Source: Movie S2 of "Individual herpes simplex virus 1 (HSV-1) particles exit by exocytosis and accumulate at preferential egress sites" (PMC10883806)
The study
The authors built a recombinant HSV-1 carrying a pH-sensitive fluorescent reporter and used live-cell fluorescence microscopy to study how progeny virus leaves infected cells, comparing cell types and a related virus, pseudorabies virus.

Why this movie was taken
It shows a PK15 cell (pig kidney epithelial line) infected with HSV-1 IH02, imaged live at 6-7 h post-infection, for comparison with other virus and cell combinations. Green is gM-pHluorin, a viral envelope protein fused to a GFP variant that is dim in acidic compartments and bright at the neutral pH outside the cell. Magenta is mRFP-VP26, a viral capsid tag that is not pH-sensitive. Imaging appears to be TIRF, which favours signal near the surface attached to the glass. Single panel, two colours merged; no clock is printed. The movie covers 3 min 56 s of imaging. Scale bar 10 µm (length taken from the matching figure).

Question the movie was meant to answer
How, and where across the attached surface of the cell, is viral material released during the recording?

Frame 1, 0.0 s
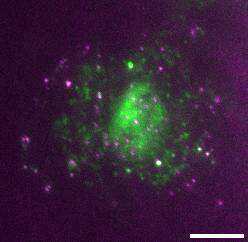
This PK15 cell is well into making HSV-1. Herpesvirus capsids are known to assemble in the nucleus, exit to the cytoplasm and bud into trans-Golgi or endosomal membranes carrying viral glycoproteins such as gM. Each enveloped virion then sits inside a transport vesicle, which must fuse with the plasma membrane to free it. Because the vesicle lumen is usually acidic, gM-pHluorin there stays dim. Fusion exposes it to neutral medium, so a release should appear as a sudden gM flash, with mRFP-VP26 showing whether a capsid was aboard. The experiment asks where on the attached surface those flashes occur.

At the start, gM-pHluorin is concentrated in a broad central patch about 10 by 14 µm, dotted with capsid-bearing puncta. The patch is probably gM-rich membrane at near-neutral pH, either Golgi-related compartments or surface membrane; its diffuse look does not decide which. Around it, some puncta carry mainly VP26, fitting unenveloped capsids or virions in acidic vesicles. Others carry both markers and may already be released and stuck beneath the cell. One bright spot above the patch is mostly gM, perhaps capsid-free membrane or a light particle. A single frame cannot show when any of these fused.

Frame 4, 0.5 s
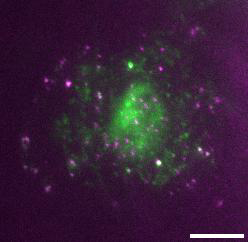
No release is visible in this half second: no punctum shows a sudden gM-pHluorin flash, and the gM-rich patch keeps its shape, dimming slightly, by no more than flicker or bleaching could explain. The brightest particles carrying both gM and VP26 stay in place below the patch and toward the cell's margin, and the mostly-gM spot above it also persists. Their stability fits virions or membrane already held at the surface, though half a second is too short to exclude docked, near-neutral vesicles.

A few fainter capsid signals do change. One VP26 punctum between the patch and the cell margin shifts slightly and brightens without a matching gM rise. It has probably moved closer to the glass, as a capsid or an acidic, virion-carrying vesicle would, but noise could contribute. Either way, capsid brightening alone does not show fusion.

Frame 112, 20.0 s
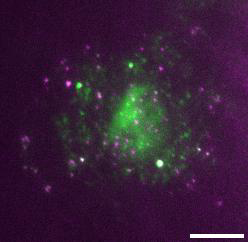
The cell now appears to be releasing virus by separate fusion events at scattered surface sites outside the gM-rich patch. On the lower flank, a VP26 punctum with little gM waits from about 8 s; at 16 s gM-pHluorin rises about fivefold there and VP26 more than doubles, then the particle stays put, as expected for a released virion held against the glass. By 18 s gM flashes beside a long-standing VP26 punctum on the upper flank, some 14 µm away. A faint capsid signal gathers at the flash site from about 11 s, suggesting a docked acidic vesicle whose lumen was then neutralised on fusion.

The bright double-labelled particle below the patch nearly doubles its gM signal in steps between 8 and 14 s and remains so, probably because another vesicle fused beside it. A mostly-gM spot flashes at about 8 s and loses over half its signal in several seconds, as vesicle-membrane gM spreading into the surface would. At the patch's edge a particle carrying both markers appears at 6.5 s and stays through 20.0 s; with no wait seen first, it could be a released virion or a near-neutral vesicle that arrived. The patch itself barely changes.

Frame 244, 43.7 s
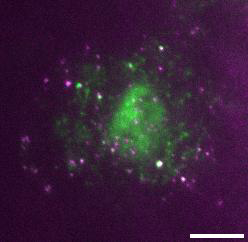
The cell keeps releasing virus one particle at a time, with four more probable fusions in 24 s at sites up to about 25 µm apart. The clearest is on the upper flank. There, a VP26 punctum had been waiting since the start with little gM signal, and at 39.4 s gM-pHluorin flashes at the same place and stays on. That is what a virion in a docked, acidic vesicle should do when a fusion pore opens and neutral medium enters. VP26 brightens about threefold at the same moment, as if the virion also came closer to the glass. Beside the patch, a punctum already carrying both markers more than doubles its gM by about 25 s. Double-labelled particles also appear at the patch's lower edge at 35 s and near the lower margin by 42 s, the latter after faint VP26 signal waited there for about 5 s.

Each particle stays put afterwards, so virions probably remain trapped against the glass. The particle released on the lower flank at 16 s has lost nearly half its gM but only about a fifth of its VP26. This is too slow for vesicle-membrane gM leaving the site, which in pseudorabies-infected PK15 cells has half-times of 0.3 and 2.4 s [PMC4959669], so bleaching is likelier. The mostly-gM spot above the patch also dims, revealing a paler core, so it may carry a capsid after all.

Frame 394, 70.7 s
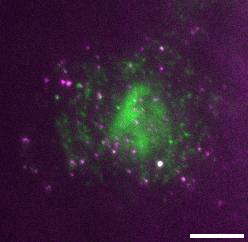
The cell goes on releasing material at separate surface sites, and some of the new events carry little or no visible capsid. A compact gM-pHluorin spot switches on at the patch's flank by 45 s and persists. At the far margin a pale signal arrives at about 49 s and its gM jumps threefold at 56 s, then fades slowly. They could be light particles, though a weak capsid signal could be hidden under the gM flash. At the patch's other side a gM spot behaves differently: it shines at 45-48 s, disappears by 51 s, and returns from 58 s with brief dips. That reversibility suggests a vesicle moving in and out of the evanescent field, or a pore that opens and recloses, rather than a completed release. At 46 s a double-labelled particle also settles at the cell's lower edge and stays, consistent with a released virion.

The particle that appeared at the lower margin by 42 s has lost about a quarter of its gM by 57 s and over 40% by 70.7 s, while VP26 falls more slowly. This gradual fading fits gM bleaching faster than VP26, although pore closure and re-acidification could look similar. On the upper flank, a second VP26 punctum arrives beside a bright one at 52.9 s and jumps closer and brighter at 63.7 s without a clear gM flash, probably unfused cargo.

The gM-rich patch slowly reshapes, with no sudden flash across it.

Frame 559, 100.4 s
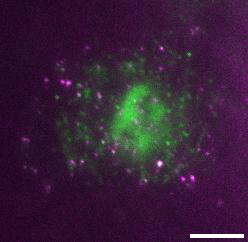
The cell keeps releasing material at separate sites, with three probable fusions. At the patch's side, where a gM spot had been switching on and off, gM-pHluorin jumps at 72 s and then stays compact with little VP26, as expected of a retained light particle. Near the upper margin, gM switches on at 84-85 s with no clear VP26 seen waiting there. It falls by half in about 7 s and then fades more slowly, remaining visible at 100.4 s; vesicle-membrane gM spreading away from a smaller retained particle could give these two phases. On the opposite flank, about 22 µm away, a faint capsid signal hovers from about 67 s, and both markers rise there at 99 s, probably a virion release.

More cargo is also arriving. Beside the VP26 particle retained at the lower margin, a second capsid signal arrives at 77 s, shifts, then settles and doubles in brightness at 90.5 s. A small gM rise comes with it and then fades at the rate of other released particles, so this may be a virion with little gM fusing, although channel overlap could contribute.

Of the earlier particles, the brightest one below the patch loses gM late in the interval, and one near the upper margin is now mostly VP26. Both stay put, so their capsids remain at the surface while gM is bleached or re-acidified.

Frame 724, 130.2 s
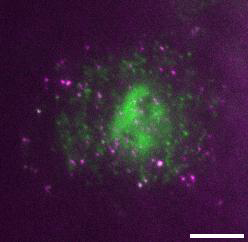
The cell releases virus again at two widely separated places, almost together. At about 112 s, one compact particle carrying gM-pHluorin and VP26 lights up at the far flank margin and another at the lower edge, about 23 µm apart. Both stay put through 130.2 s, as expected of virions exposed to neutral medium but held against the glass. At the flank site a very faint punctum had been sitting within half a micrometre since about 82 s, so that vesicle probably waited some 30 s before fusing. No punctum is seen waiting at the lower site, where the vesicle probably fused soon after it arrived. That particle lies little more than 1 µm from an earlier double-labelled particle, perhaps a locally reused site, though chance could explain that.

Cargo delivery continues. A VP26 punctum arrives above the patch at about 122 s and stays without a gM flash. Another travels along the patch's edge between 124 and 128.5 s, covering about 3 µm, pausing for about a second beside the gM spot retained there and moving on, so it passed near the membrane without fusing. A double-labelled spot near the upper margin lasts only from about 109 to 115 s, too briefly to count as a retained virion.

The gM spot near the upper margin fades almost completely, in keeping with capsid-free cargo, though re-acidification remains possible. The patch shows no flash.

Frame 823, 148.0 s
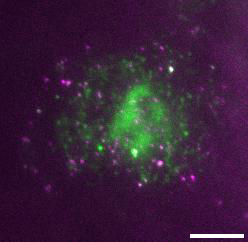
The cell fuses virus-carrying vesicles in a burst, and one virion's wait before release can be followed. The VP26 punctum that settled above the patch at about 122 s moves under 1 µm, gains gM-pHluorin at 132.9 s, flashes strongly with both markers at 135.0 s, then stays put. This fits an acidic vesicle held near the membrane for about 11 s before its pore opened and neutral medium entered, so late gM gain here reflects fusion, not simply arrival. In pseudorabies-infected PK15 cells, particles likewise pause for about 9 s before exocytosis [PMC4256261]. VP26 also brightens about threefold as gM flashes, so the virion probably moves closer to the glass as it is released.

By 146.5 s, gM also flashes at the patch's lower edge over a faint capsid signal already there, probably another virion release. A fainter double-labelled particle appears near the upper far margin at 136.1 s and persists.

About 20 µm from the first event, a gM spot switches on at 131-132 s with no clear VP26. It stays compact for over 15 s, more like a retained light particle than vesicle membrane dispersing into the surface.

Another VP26 punctum settles beside the patch by 139.0 s without a strong gM flash, so delivery continues.

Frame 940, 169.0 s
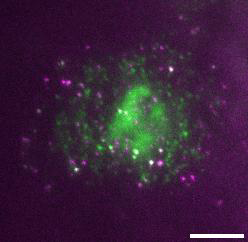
The cell speeds up its release, with about seven probable fusions in 21 s, most of them at the edge of the gM-rich patch. The flash at the patch's lower edge persists and resolves by 151.6 s into two neighbouring particles, probably two virions released about 1 µm apart. By 158.4 s a double-labelled particle appears some 1.6 µm from a long-retained VP26 particle. The VP26 punctum that settled beside the patch at 138-139 s stays within half a micrometre, pale in gM, until gM more than doubles at 159-160 s; its wait of about 21 s exceeds the 11 s seen before.

Others switch on at the patch's flank by 162.0 s, on the lower flank by 164 s, and beside the patch at 168 s. Far from the patch, on the upper flank, gM also rises at 152-153 s over a faint capsid signal already there. A spot inside the patch is seen only from 168.5 s, too briefly to count. Between 146 and 169 s, six of eight fusions fall inside or within about 1 µm of the patch, more than its share of the surface would predict. This may mean locally favoured delivery or fusion, but few events are available to test it.

The mostly-gM spot from 132 s stays compact and dims gradually. Its half-time of about 40 s matches capsid-bearing particles and is far slower than gM spreading in the membrane, so the retained light-particle reading stands and bleaching is the likely cause.

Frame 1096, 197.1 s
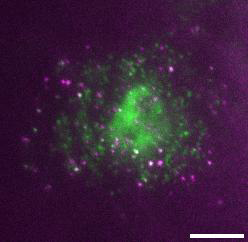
The cell fuses three more virus-carrying vesicles by about 176 s, then shows no clear new fusion for the remaining 20 s, a marked lull after the burst. On the far flank, the particle released at 99 s had faded to a mostly-VP26 punctum; at 175.5 s it jumps in both markers at the same spot and stays. Having already been exposed, it is unlikely to flash a second time on its own, so a second virion-carrying vesicle probably fused at the same place, although a recaptured, re-acidified particle reopening to the medium could look alike. At that side's margin, a faint signal waits from 160 s and gM-pHluorin rises there at about 171 s, leaving a small pale spot that persists.

On the opposite flank, gM flashes at 176 s with little VP26 and loses over half its signal by 197.1 s, faster than most retained particles but slower than gM known to spread in the membrane, perhaps a mixture of the two. A VP26 punctum visible for about half a second near 173.9 s lay about 3.7 µm away. It could have travelled there, but I cannot link the two.

Another VP26 punctum reaches the lower margin at about 180 s, leaves the surface zone near 186 s and returns by 190 s without a gM flash. Cargo therefore still arrives, and approach to the membrane can be reversible.

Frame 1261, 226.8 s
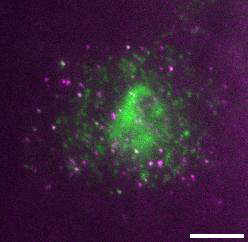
The cell resumes releasing virus one vesicle at a time, with five probable fusions between 198 and 210 s at sites up to 26 µm apart. On the flank, a faint capsid signal had waited about 13 s when gM-pHluorin and VP26 both jump at 198-199 s, and the particle stays put. About 8 µm away, nearer the patch, a gM-bright spot with some VP26 switches on at 201 s and dims but persists. At 203 s another particle lights up at the lower edge, then loses about half of both markers in 10 s. Because VP26 falls with gM, the particle probably moved slightly away from the glass; gM loss alone would not explain it.

On the upper flank, gM rises at 207 s and peaks by 210 s over the particle that had brightened there at 152-153 s, so a further vesicle probably fused at that site. Near the upper margin, a small mostly-gM spot appears at 209.5 s and fades by about half in 18 s. At the upper margin itself, a VP26 punctum waits from about 213 s and gains gM at 226 s, another likely virion release.

VP26 comes and goes beside the patch from 207 s and is bright by 226.8 s without a gM flash, so unfused cargo still arrives. The patch shows no abrupt, patch-wide flash, so release still looks dispersed rather than confined to it.

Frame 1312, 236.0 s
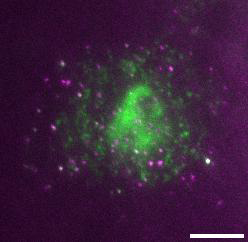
The cell is still releasing virus as the recording ends, at two sites about 27 µm apart on opposite flanks. In the final second gM-pHluorin jumps over threefold and VP26 roughly doubles over the capsid-bearing punctum that had been hovering near the margin since about 180 s. Neutralisation alone would raise only gM, but capsid signal has also risen at earlier fusions over single waiting capsids, probably because the virion moves closer to the glass as its vesicle opens. One docked virion fusing after a long, interrupted wait therefore suffices, though a second arrival is possible. No later frame can test its persistence. On the other flank, a faint VP26 punctum that had waited since about 208 s gains gM at 234 s and stays put.

The upper-margin particle that gained gM at 226 s persists and drifts about 0.5 µm while both markers fade together, as a retained virion easing away from the glass would. The VP26 punctum beside the patch fades from about 230 s without a gM flash, so that cargo probably left the membrane unfused.

Over four minutes, the cell released material mostly as single, dispersed fusions across the attached surface, with occasional local clustering. Many particles stayed where they appeared, probably trapped against the glass.

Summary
This PK15 cell exports HSV-1 by carrying enveloped virions in vesicles that fuse with the plasma membrane. Other work shows the envelopes form on trans-Golgi or endosomal membranes. gM-pHluorin is dim in an acidic vesicle and brightens when a fusion pore admits neutral medium, while mRFP-VP26 shows whether a capsid is aboard.

Probable fusions began by about 8 s and continued to 236.0 s, roughly 38 in all. At 39.4 s gM flashed over a VP26 punctum waiting on the upper flank. Another punctum, settled at about 122 s, gained gM at 132.9 s and flashed with both markers at 135.0 s. The pace was uneven: 3 fusions between 57 and 111 s, 13 between 130 and 176 s, none from 177 to 198 s, then more. Many capsids stayed where they appeared while their gM faded. Other VP26 puncta arrived without flashing, and some left. The patch reshaped slowly but never flashed as a whole.

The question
The movie answers this partly, though well for the attached surface. The cell releases material mainly through separate fusions, usually one particle at a time, at scattered sites that span up to about 35 µm. The clearest evidence is at 39.4-42 s and 122-135 s, where waiting capsids gain gM in place. Over the whole recording, 9 of 38 events fall inside or within 2 µm of the gM-rich patch, close to the 11 expected from its share of the area. A short run at 146-169 s does favour its edge, but I see no single dominant exit site or bulk discharge. In the companion Vero recording, by contrast, about 17 of 39 comparable flashes fall at two cell tips; each movie shows one cell.

The movie does not show the upper or lateral surfaces. It cannot prove pore opening for every spot, because arrival near the glass also brightens signal, and one cell cannot establish what is typical.

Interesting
1. Retained particles lose gM but keep VP26: the one released at 39.4 s is mostly VP26 by 169.0 s, and that from 135.0 s by 236.0 s. Many released spots, with or without a capsid, lose half their gM in about 30-46 s, far slower than gM leaving a fusion site in the membrane of PK15 cells (0.3 and 2.4 s for pseudorabies virus [PMC4959669]). gM spots outside the Vero cell fade too. Bleaching is therefore the likeliest cause, with re-acidification possible. Brief ammonium chloride should restore re-acidified gM; varying exposure would test bleaching.

2. Cargo waits differ: about 5, 11, 13 and 21 s for some capsids, 25-30 s for others, and at least 39 s for one, against about 9 s for pseudorabies virus in PK15 cells [PMC4256261]. Some leave unfused. Fusion may be limited by docking or priming. VP26 also brightens, often two- to sixfold, as gM flashes, perhaps because the virion moves closer to the glass. Confidence is moderate, since faint waiting signals could be unrelated. Faster tracking with an exocyst or SNARE marker, plus knockdown, would test this.

3. Some gM flashes show little VP26 (72, 84 and 131 s). Those at 72 and 131 s stay compact and fade like virions, as light particles should; that at 84 s first halves in 7 s, perhaps including vesicle-membrane gM. Confidence is low, since gM can mask weak VP26. Separate channels and correlative electron microscopy would distinguish them.

